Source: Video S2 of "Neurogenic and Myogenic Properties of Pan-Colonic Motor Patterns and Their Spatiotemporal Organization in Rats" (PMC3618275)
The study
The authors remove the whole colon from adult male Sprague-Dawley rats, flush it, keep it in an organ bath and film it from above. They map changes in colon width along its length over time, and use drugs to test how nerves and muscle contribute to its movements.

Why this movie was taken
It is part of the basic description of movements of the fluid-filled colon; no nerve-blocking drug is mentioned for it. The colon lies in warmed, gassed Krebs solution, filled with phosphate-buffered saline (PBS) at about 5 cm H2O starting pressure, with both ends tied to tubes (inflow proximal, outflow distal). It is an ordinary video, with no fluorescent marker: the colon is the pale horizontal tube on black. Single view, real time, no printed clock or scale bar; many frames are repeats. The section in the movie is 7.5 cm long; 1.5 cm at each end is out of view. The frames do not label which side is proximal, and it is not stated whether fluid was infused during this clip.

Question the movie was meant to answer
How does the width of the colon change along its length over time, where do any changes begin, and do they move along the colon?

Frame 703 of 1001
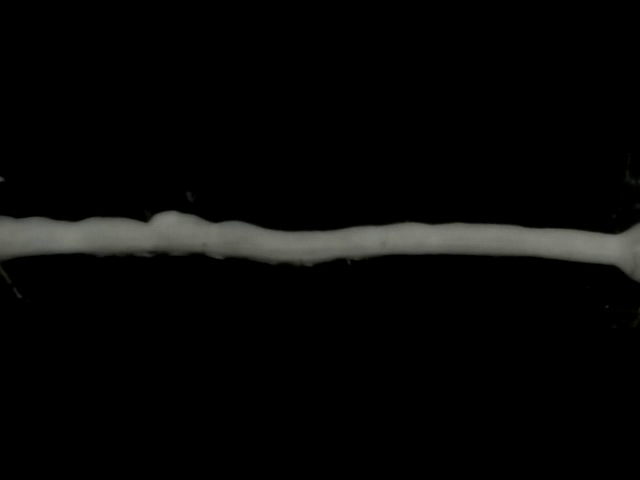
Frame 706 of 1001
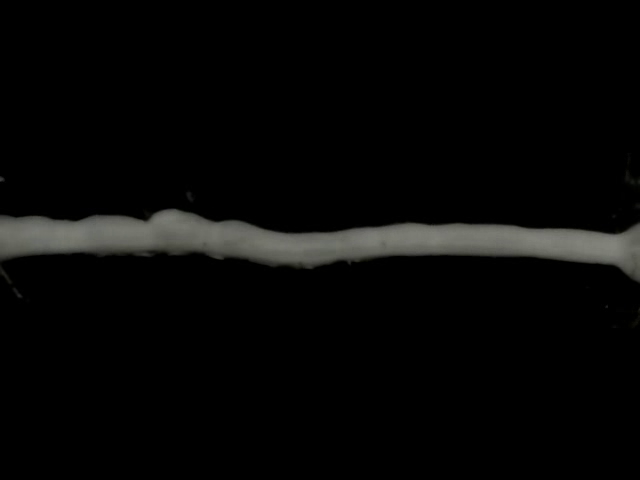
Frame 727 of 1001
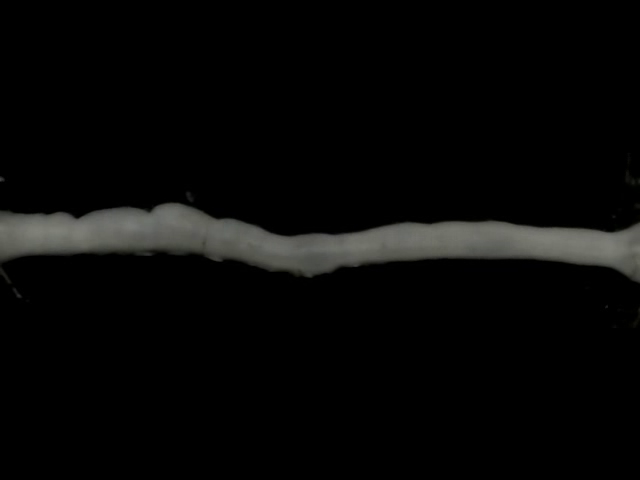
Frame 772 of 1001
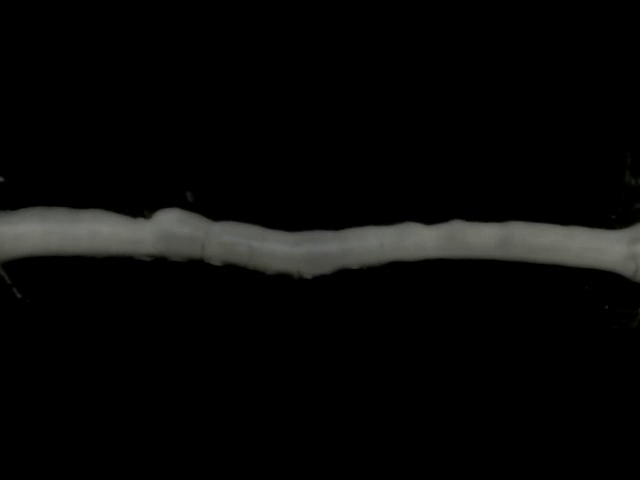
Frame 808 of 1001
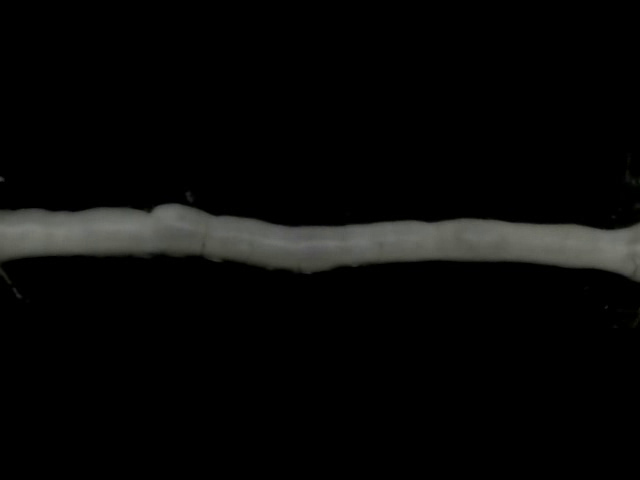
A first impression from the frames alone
Relaxation starts together but finishes in sequence, roughly in the order the segments contracted. The summary says the contraction ends almost at once along the gut. Onset does look shared near frames 700 to 714, but the time course differs. The mid-gut origin widens and darkens most by frames 714 to 743. Gut about 1 cm from the wide edge gains most width near frames 743 to 771 and again after 808. The waist near the edge is still constricted at frame 857. The mid-gut site contracted first (about frame 345 to 361) and the wide-end site last (about frame 500 to 543), so each place may hold force for a similar time, very roughly 350 frames. A fixed local contraction duration would be a different mechanism from a single whole-gut switch-off, and both could contribute.

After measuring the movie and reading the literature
Squeezed colon lets go almost all at once
When a long squeeze of the rat colon ends, most of the squeezed stretch starts to widen almost together and then refills unevenly, so each piece of gut is not simply holding its squeeze for a set time.

The first reader saw that the squeezed colon starts to relax together but finishes in sequence, and proposed that each place holds its contraction for a similar time. What the films cannot test comes first: there is no pressure or nerve recording, so why the gut widens (muscle letting go, or fluid returning) is open.

Along the second neck, contraction arrived over about 160 frames (half-contraction 351 to 512), yet the first tenth of relaxation fell between frames 690 and 709 at all 30 of 31 positions that gave a value. A shared onset was seen in 4 of 4 ordinary or interrupted long contractions: this one, two in S1 and one in S4. In S4 the distal side of the main neck began slightly first, as the paper says. S1 to S3 may be one preparation.

The finish is spread out but only loosely ordered. Half-relaxation runs from 713 to 763. Rank correlation with contraction time is 0.45 at half, 0.49 at three quarters and 0.02 at 90%. The three-quarter trend passes a circular-shift test over the whole neck (p 0.02 to 0.03) but not without the fast origin. Time to regain 70% of initial width is also ordered. Across events, order at three quarters passes in 2 of 4. A partial effect of contraction age therefore stays possible.

A fixed duration does not. Relaxation would have to follow contraction one for one; slopes here are at most 0.38, and hold time falls from 398 to 224 frames.

Two results go against a simple switch-off. The proximal neck of this movie began to widen about 200 frames before the second, with a further step near 700 to 715. In the tandem contraction of S3, the second neck opened largely in contraction order (slope 1.10), from the side of the trapped pool as it emptied. That is one event; its test weakens with other choices, and its far end opened early.

The source paper already states the main result: sudden relaxation of the whole contracted colon, moving orally, with fluid flowing back. Table 1 gives its speed, and Figure 1b plots this event with a nearly straight rear edge. The other figures were opened too. The nearest other paper opened, on rabbit colon, shows how pressure with width could separate active from passive widening. So the part that holds is in the paper, and the proposed mechanism is not supported.

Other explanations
1) Fixed local contraction duration: about 3% for this movie. Needs slope 1 and constant hold. Found slopes 0-0.38 on every measure in S2's second neck and hold 224-398 frames. In all 4 LDCs the onset slope is 0 or negative.
2) Shared onset plus a partial effect of contraction age on late recovery: about 20%. For: S1 second slope 0.49-0.56 at 50-75%, p 0.01; S2 75% slope 0.37, p 0.03. Against: S1 first (75% rho -0.16; 90% rho -0.86), S4 main neck (75% rho -0.38), S2 90% p 0.9 and S2 without its origin. Initial width, distance from the outflow and age rise together along the neck, so age is not isolated.
3) Purely passive opening by returning fluid: not separable from loss of drive here, so it is a cause within either account and gets no separate probability. The needed test, pressure with width, was not recorded.
4) Measurement artefact: about 2% for the shared onset, since four width measures and intensity agree. Local bumps in 50% times may be ripples or integer-pixel effects.

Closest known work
PMC3618275 (source; opened in passages; all figures viewed): nearest. Same event, shared sudden relaxation stated and plotted. Left as new: only the position-by-position numbers, and that S2's proximal neck and S3's second neck depart from the stated pattern.
PMC3997013 (rabbit distal colon; opened in passages): mean active contraction at one point 3.8 s, and pressure plus diameter separate active from passive widening. Other species and motor pattern.
PMC11101669 (rat; opened in passages): same LDCs, proximal hold prolonged by yeast extract; no relaxation order in the passages read.
PMC3622892, PMC3909344, PMC5307310: titles and abstracts only.

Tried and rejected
Fixed local duration in S2: rejected (slope well below 1, hold not constant). Ordered completion as a general rule: 2 of 4 LDCs, changes with the fraction chosen and the origin. Late waist near the edge: barely narrower than neighbours. Retrograde onset as a firm result in S2: about 10 frames, near the method's limit; clearer in S4. Kink fits in S1 gave no reliable direction (rho 0.36 and 0.12). First S4 measurement discarded for wrong contraction times. Seconds not given: frame rate not verified.

